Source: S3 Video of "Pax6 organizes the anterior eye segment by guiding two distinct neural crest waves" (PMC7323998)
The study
The authors follow cranial neural crest cells in living zebrafish embryos, using fluorescent reporter lines, to learn how these cells contribute to the eye and what role the pax6a and pax6b genes play.

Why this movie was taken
To follow canonical Wnt signalling activity in neural crest cells over time. One untreated double transgenic embryo, Tg(sox10:h2a-tdEosFP;Wnt-rep), was filmed by light sheet microscopy (DSLM). Blue: nuclear EosFP driven by sox10 sequences, marking neural crest nuclei. White: signal where EosFP and the Wnt reporter (nuclear mCherry under TCF-binding sites) colocalize, overlaid on the blue. Single panel, dorsal view, anterior left. The clock gives hours post-fertilisation (hpf), from 10.0 to about 28.0 in the usable frames. The inset plot (0 to 10, axes unnamed) is probably mean Wnt reporter intensity in neural crest cells over the recording, with a vertical line for the current time. Frame interval and scale not stated.

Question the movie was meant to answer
When and where is the Wnt reporter active in sox10-positive neural crest cells?

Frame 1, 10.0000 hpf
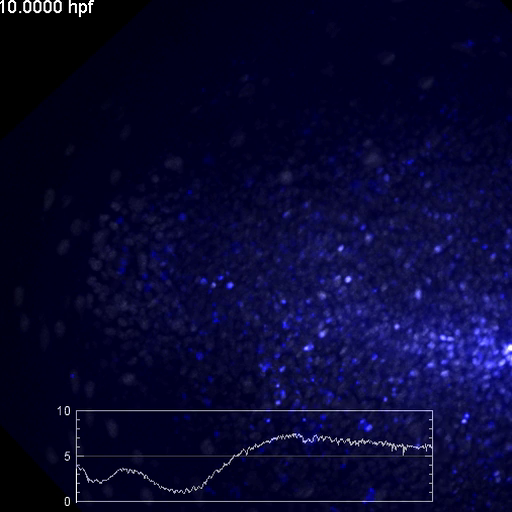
Cranial neural crest cells arise at the border of the neural plate, then leave the dorsal neural tube and migrate into the head, where some surround the eye and contribute to its anterior tissues. Sox10 is switched on as crest cells are specified, so H2A-tdEosFP marks their nuclei. In canonical Wnt signalling, ligand binding stabilises β-catenin, which enters the nucleus and activates genes with TCF; the reporter's TCF sites turn that into nuclear mCherry. Because mCherry must be made, mature and decay, it trails the signal and reports recent history. In other work, Wnt helps induce crest and posteriorise the neural plate; this movie asks when crest cells themselves respond.

At 10 hpf, the end of gastrulation, the embryo has no recognisable eyes or migratory crest streams. Sox10-reporter nuclei are sparse and scattered, and many may not be committed crest, since sox10 expression is only starting. Colocalised signal is strongest in a dense posterior group, fitting high posterior Wnt activity, and faint over most of the future head. The large, pale, widely spaced nuclei at the periphery are probably covering-layer or yolk nuclei, not crest. The plot begins near 4, a modest value that may include such background.

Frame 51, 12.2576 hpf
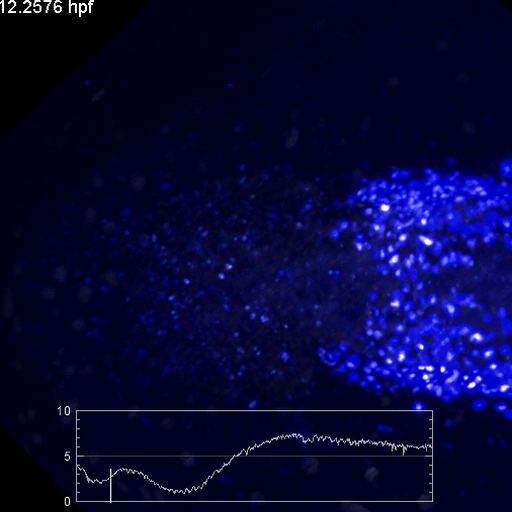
The cranial neural crest has now been specified: from about 11.1 hpf, cells on both sides of the neural plate switch on the sox10 reporter strongly, first laterally at the posterior edge of view. By 12.3 hpf they form two dense bilateral fields whose front has extended forward and toward the midline. Newly expressing cells, neural plate convergence and early cell movement could all contribute; organised migratory streams are not yet evident.

Wnt response within this population is uneven. A scattered minority of nuclei colocalises strongly with the Wnt reporter while neighbours show little, perhaps because cells differ in ligand exposure or in how recently they responded. The plot falls to about 2, then climbs toward 3 as these nuclei appear, though colocalisation also rises simply because EosFP is now abundant.

The posterior group seen at 10 hpf faded before these fields appeared, so it was probably not established crest, and the plot's starting value likely reflects other tissue. The anterior nuclei remain dim, supporting that they are uncommitted or background.

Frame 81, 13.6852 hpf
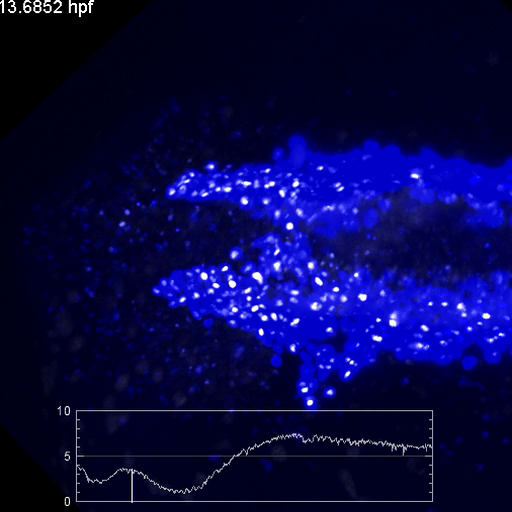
The cranial crest is reorganising from two broad fields into lateral bands with leading tongues and a separate midline population, probably the start of directed migration. On each side, a narrow tongue of sox10-reporter nuclei extends forward and clearly outruns the crest nearer the midline. Scattered nuclei in front also shift forward, so part of the advance is movement of the whole head.

Between about 12.4 and 13.0 hpf, crest nuclei join the two fields across the midline, and many there have strong Wnt reporter signal. In the paper's EosFP recording, apparently of this same embryo, these midline cells are outlined as a second crest population, 2°NC, distinct from the 1°NC of the bands. The bridge then thins, and the midline behind it clears as the bands become denser. Its cells may spread along the midline, though keel formation could also rearrange them.

Wnt-positive nuclei persist in both tongues and in a small lateral outgrowth on one side, so reporter signal is compatible with movement, although mCherry may be carried over from an earlier response. The plot peaks near 3.5 at about 13 hpf and is only beginning to fall; saturated EosFP in the outer bands limits comparison there.

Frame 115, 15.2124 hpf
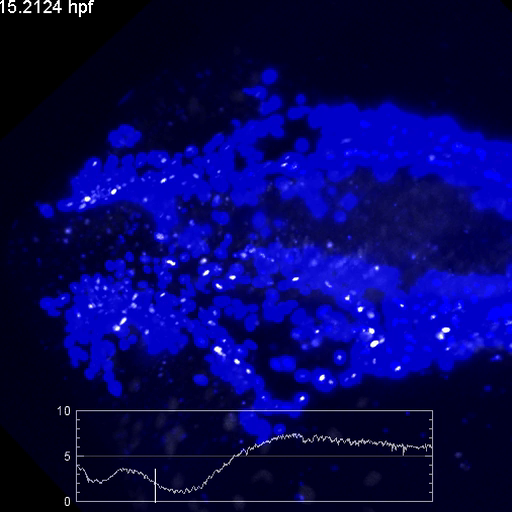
The cranial crest is now clearly migrating, and its average Wnt reporter signal falls as it disperses. Both leading tongues advance steadily. One fans out at its front, while lateral outgrowths lengthen on both sides behind them. Gaps open between nuclei from about 14.7 hpf, so packed bands are loosening into separate cells and chains. The anterior cells are probably spreading around the forming optic vesicles, which are unlabelled. Loosely spaced nuclei now occupy a longer stretch of the dorsal midline, so the earlier bridge has spread rather than simply cleared.

The plot drops from about 3.5 to 2, and strongly colocalised nuclei become fewer, most noticeably in the tongues after 14.9 hpf. In other embryos, reduced canonical Wnt activity accompanies crest migration, so the response is probably being turned down. However, mCherry is usually long-lived; dilution by division, newly labelled Wnt-low cells or rising EosFP may add to this rapid fall. Scattered Wnt-positive nuclei among the migrating cells argue against complete shutdown being necessary for movement.

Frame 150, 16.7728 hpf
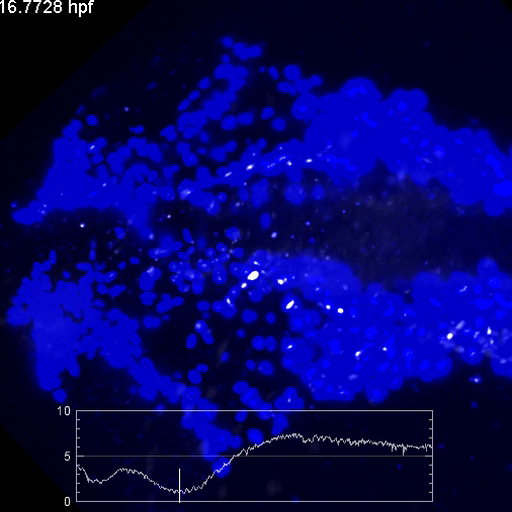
The migrating crest reaches its lowest Wnt reporter level so far, and the low state is regional. The plot falls from about 2 to 1 and flattens. In the anterior crest, one side loses nearly all strong signal by about 15.7 hpf, while the other keeps a few positive nuclei at its leading tip until after 16.2 hpf. Strong nuclei remain near the midline and in the posterior bands. Perhaps cells leave Wnt sources near the dorsal neural tube and midbrain-hindbrain boundary, known from other work. Some bright nuclei disappear within about 0.3 h, faster than mCherry decay alone would usually allow. Because total strong signal also rises and falls by roughly a fifth over such times while EosFP stays steady, dim nuclei crossing the detection threshold are the likeliest cause, so single short-lived nuclei should not be read as pulses of signalling.

Meanwhile, the anterior crest spreads sideways and the lateral streams lengthen, leaving sparse territory between them on both sides. These arms probably pass in front of and behind the unlabelled optic vesicles, so Wnt-low crest is likely approaching the eye.

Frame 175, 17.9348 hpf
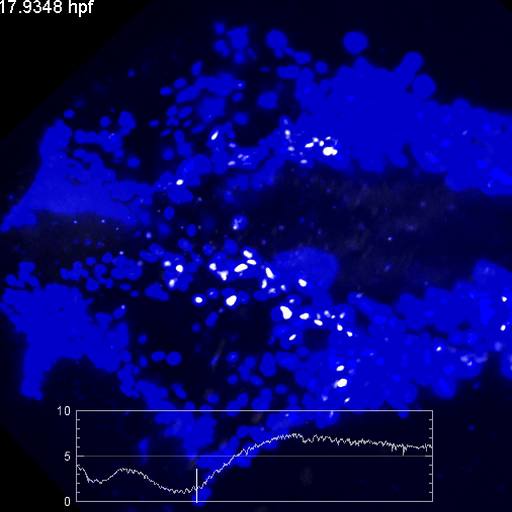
Canonical Wnt signalling is probably rising again in part of the migrating crest, beginning a second phase of reporter activity. The plot stays near 1 until about 17.4 hpf, then climbs toward 1.5. In the loose crest beside the dorsal midline, dim nuclei brighten in steps from about 17.1 hpf and more join them, which fits new mCherry accumulating rather than bright cells arriving. Because mCherry must be made and mature, signalling probably resumed before the plot turned.

The response is concentrated in cells outlined as the second crest population, 2°NC, in the paper's EosFP recording of apparently the same embryo. On the more active side, the Wnt-positive share of their EosFP area rises from about 1% to 7% between 17.0 and 17.9 hpf; outside the outlines it only rises from about 0.8% to 1.3%. Strong nuclei also line the posterior border of the sparse, presumed optic territory there, while the other side has fewer, along its medial stream. The dense anterior crest and most far-lateral cells stay low, and the posterior cluster weakens. A Wnt source near the dorsal midbrain or hindbrain or a difference in competence between the two crest populations could explain this. The migratory low state is evidently not permanent for the population.

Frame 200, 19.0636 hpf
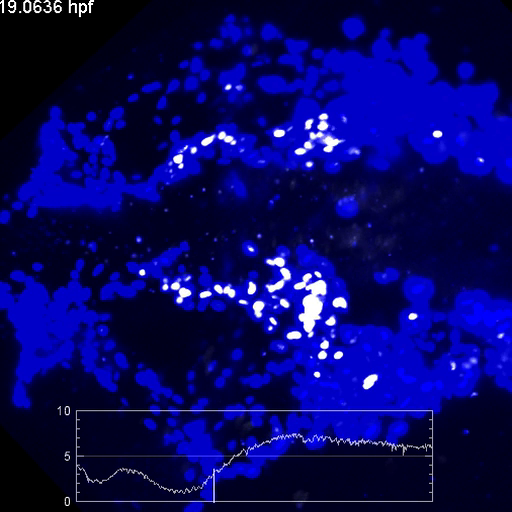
The second Wnt phase is now strengthening and has become bilateral, with the plot doubling from about 1.5 to 3. On the more active side, previously dim or negative nuclei in the crest behind and medial to the presumed eye brighten from about 18.1 hpf. They then pack into a dense group by about 18.7 hpf, so both new reporter production and cell gathering build this focus. The other side, which earlier lagged, gains a matching smaller group and a file of positive nuclei along the medial eye border. Its EosFP is also about a sixth dimmer in the medial crest, so poorer imaging there may exaggerate the lag.

On both sides, medial crest cells draw away from the midline and align along this border, perhaps displaced by the growing brain or following the optic surface. Because they stay positive there, the source could be the adjacent brain, as suggested earlier, or the eye and its surroundings. Faint paired patches beside the brain midline, at the level of the rear group, might be reporter activity in the brain itself.

The posterior crest is about as rich in EosFP as the medial crest yet stays low, so the rise is regional rather than a consequence of EosFP level. The anterior crest is low too, but its EosFP is about a third dimmer, which could hide some colocalisation.

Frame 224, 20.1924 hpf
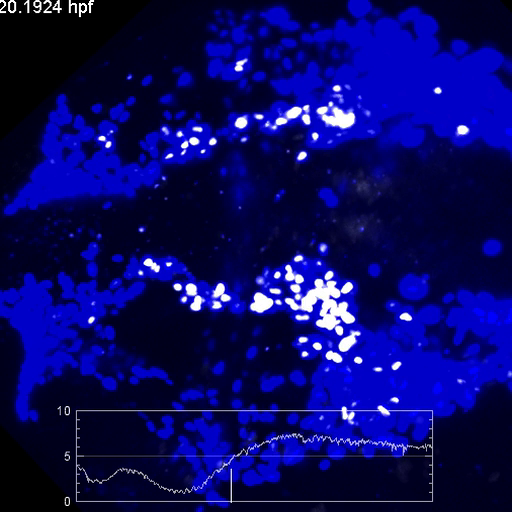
The second Wnt response now exceeds the first and is spreading through the crest around the presumed eye. The plot climbs from about 3.3 to 4.7, passing the earlier peak near 3.5. On the less active side, positive nuclei fill the gap between the medial eye file and the group behind the eye, making a nearly continuous chain by about 19.8 hpf. Some dim nuclei brighten there, so new reporter production probably contributes alongside rearrangement.

On the more active side, the dense group extends backward and sideways, and from about 19.4 hpf a few strong nuclei appear farther out in the lateral crest. They may be positive cells migrating out with carried-over mCherry, or local responders; untracked, these cannot be separated.

The anterior crest, until now low, gains only a few positive nuclei, so the response remains regional. The less active side's chain shifts away from the midline, consistent with displacement by the growing brain, yet it stays positive, so leaving the midline does not by itself end the response.

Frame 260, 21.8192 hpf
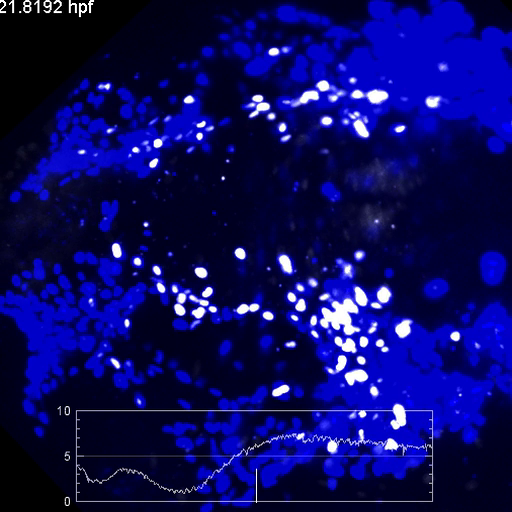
Strongly Wnt-positive crest cells are now dispersing individually from their groups, while the population average still climbs, more slowly, from about 4.7 to 6.2. On the more active side, a single bright nucleus separates from the medial eye border by about 20.5 hpf and shifts toward the midline. Others follow, leaving several isolated, uniformly strong cells over the presumed brain. This reverses the earlier outward drift for a few cells, so they are probably migrating actively. They may be pigment-cell precursors, since canonical Wnt promotes that fate in other work, but no lineage marker tests this.

The dense group behind the eye also loosens, and more strong nuclei appear in the lateral crest, fitting outward movement with retained mCherry, local activation, or both. On the less active side, the continuous chain splits: its front part joins the anterior crest while the rest stays behind the eye. Scattered positives now reach the anterior crest there, but most of its cells, like most lateral ones, remain low.

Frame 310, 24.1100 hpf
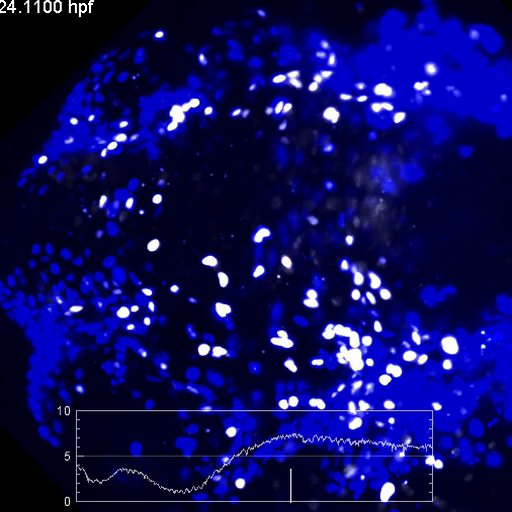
The second Wnt phase is reaching its plateau: the population average rises from about 6.2 to 7.3 and slows, even as the responding crest spreads out. On the more active side, the file along the medial eye border breaks up from about 22.6 hpf. Its strong nuclei scatter toward the midline and into the sparse ground medial to and behind the eye, with only a few visible over the eye itself, and the group behind the eye extends backward. This supports the earlier reading of active, individual dispersal. In the paper's recording of photoconverted 2°NC clusters, such cells disperse at similar ages and enter the distal side of the eye, so some of these may be bound for the front of the eye and others, over the brain, for another fate.

Lateral to the rear group, one strong nucleus becomes a close pair by about 23.0 hpf, suggesting division, although a neighbour could have joined it. Its continued brightness suggests replenished mCherry, but the display is saturated.

The anterior crest now responds more on both sides, with a compact positive cluster on the less active side. At the front midline, dim nuclei are followed by strong ones by about 23.3 hpf, fitting local activation or arrival of positive cells. Many neighbouring crest nuclei stay low, so cell competence or fate probably matters as well as position.

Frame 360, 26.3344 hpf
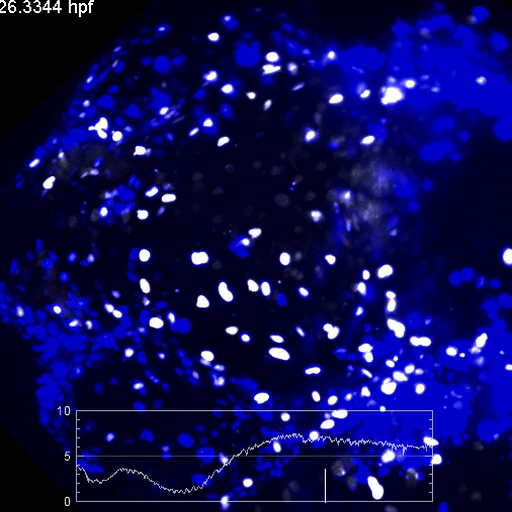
The Wnt-responding crest is now spreading out while its average response passes its maximum. The plot peaks near 7.4 at about 24.3 hpf, dips to about 6.7 between 24.9 and 25.4 hpf, recovers to about 7.2 and ends near 7. EosFP-positive area falls with the onset of the dip, so much of it is probably a change in what was detected; overall, signalling and reporter loss look close to balance, although long-lived mCherry could also sustain the mean.

On the more active side, the dense group behind the eye breaks into separate strong nuclei by about 25.2 hpf. Those over the presumed brain keep shifting and become more evenly spaced. Contact repulsion, known in crest from other work, may contribute but is not consistent. One strong nucleus overlaps an EosFP-bright, mostly Wnt-weak cell near 25.5 hpf, separates by about 25.8 hpf and moves on forward. Two other strong nuclei instead close from about 1.5 to one nuclear length apart and stay side by side.

The less active side now disperses too. Its compact anterior cluster loosens from about 24.5 hpf, and positives over the eye rise from about 9 to 17 by 25.2 hpf, then fall to about 10. Even spacing would suit pigment-cell precursors, but does not identify them, and some may belong to the eye. Most of the dense front crest stays low, so the response remains confined to a subset.

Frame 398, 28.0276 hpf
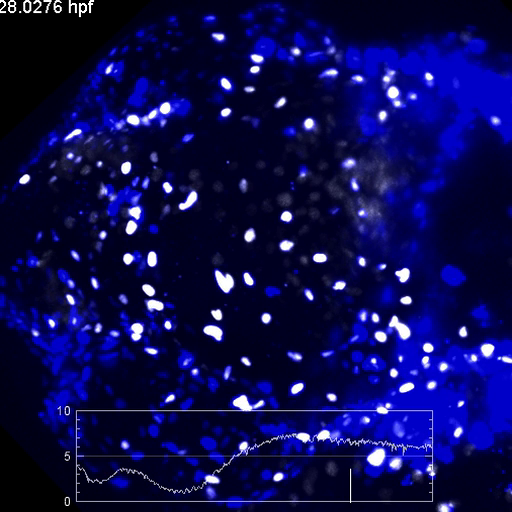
The Wnt-responding crest keeps dispersing while its average response slips slightly, from about 7 to 6.5, so the second phase has probably passed its plateau. Signalling may be easing, but mCherry dilution, newly labelled Wnt-low crest or cells leaving the imaged volume could also lower the mean. Many nuclei remain saturated, so any decline within them would be hidden.

On the more active side, the group behind the eye thins further, and strong nuclei over the presumed brain move individually. One large nucleus stays still until about 27.1 hpf, then travels some four nuclear diameters toward the midline in under an hour, with only a slight forward shift, while several others barely move. Such abrupt, one-way movement beside stationary neighbours is active migration rather than drift of the head. Several strong nuclei now sit at or close to the midline, so the two sides' positive territories are nearly meeting over the brain.

Spacing is not governed by repulsion alone: two strong nuclei meet by about 27.2 hpf and stay together to 28.0 hpf, unless they merely overlap in depth. On the less active side, several positives form a file along the front crest. The dense front crest loosens, yet most of its cells stay low, supporting a persistent difference in competence or fate.

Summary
Sox10-driven EosFP marks cranial crest nuclei, while TCF-driven mCherry reports β-catenin signalling with a delay. At 10 hpf, colocalisation is mainly posterior, before recognisable crest exists, and probably reflects other tissue. From about 11.1 hpf, crest cells switch on the sox10 reporter in bilateral fields, and a scattered minority becomes Wnt-positive, many of them in the midline bridge; the plotted signal peaks near 3.5 at about 13 hpf. From then to about 17 hpf, crest streams extend around the presumed eyes and the signal falls to about 1, although some migrating nuclei stay positive. From about 17.1 hpf, nuclei medial to and behind the eyes brighten, beginning a larger second phase. The medial ones lie in the territory outlined as 2°NC, the second crest wave, in the paper's EosFP recording of apparently the same embryo. By 19.1 hpf the response is bilateral, and it peaks near 7.4 around 24.3 hpf. Strongly positive cells separate from these groups from about 20.5 hpf and scatter over brain and, in smaller numbers, eye territory by 28 hpf, when the signal is near 6.5. The rise thus comes largely from a subset, whose cells then disperse.

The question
Partly answered. The reporter is active in two phases: a weak one at about 12–15 hpf in scattered cells of the early fields, midline and leading tongues, then a stronger one from about 17 hpf. The 15.2 hpf frame shows the first phase declining during migration. The 17.9 and 19.1 hpf frames place the second in medial 2°NC crest along the eye border and in a group behind the eye; the positive share of EosFP area inside the 2°NC outlines reaches about 17% on one side and 7% on the other by 19.1 hpf, against 4% outside. The leading 1°NC crest around the eye and the far-lateral crest stay mostly low. The 21.8 and 28.0 hpf frames show positive cells spreading. The timing of signalling itself is less certain: mCherry lags and persists, saturation and thresholding hide changes, the plot axes are unnamed, and this is one embryo with untracked lineages.

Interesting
1. Strongly Wnt-positive cells leave the eye border and spread singly over the brain, reaching the midline by 28 hpf. They may be pigment-cell precursors, since Wnt favours that fate in other work (PMC4011682), but in the paper's photoconversion recording 2°NC cells also enter the distal eye, so two fates may arise from one group. The dispersal is clear; the identity is a guess. Photoconvert single nuclei, track them, and test for mitfa, later pigment or corneal endothelium.

2. Wnt-high and Wnt-low nuclei lie side by side, and the posterior crest stays mostly low at 19 hpf although its EosFP matches the medial crest. The dense anterior crest is low too, but its EosFP is about a third dimmer, so some response could be missed there. Competence or fate may differ between these cells. I am confident of the pattern, not the cause. Activate β-catenin by heat shock or GSK3 inhibition and see whether low cells respond, then compare their transcripts.

3. The second phase strengthens first on one side, while the other lags by roughly an hour. The lagging side's medial EosFP is also about a sixth dimmer, so embryo tilt or uneven illumination probably contributes, and confidence in a real asymmetry is low. Image several embryos from both sides and use a short-lived Wnt reporter, which would also test whether signalling really pauses during early migration.

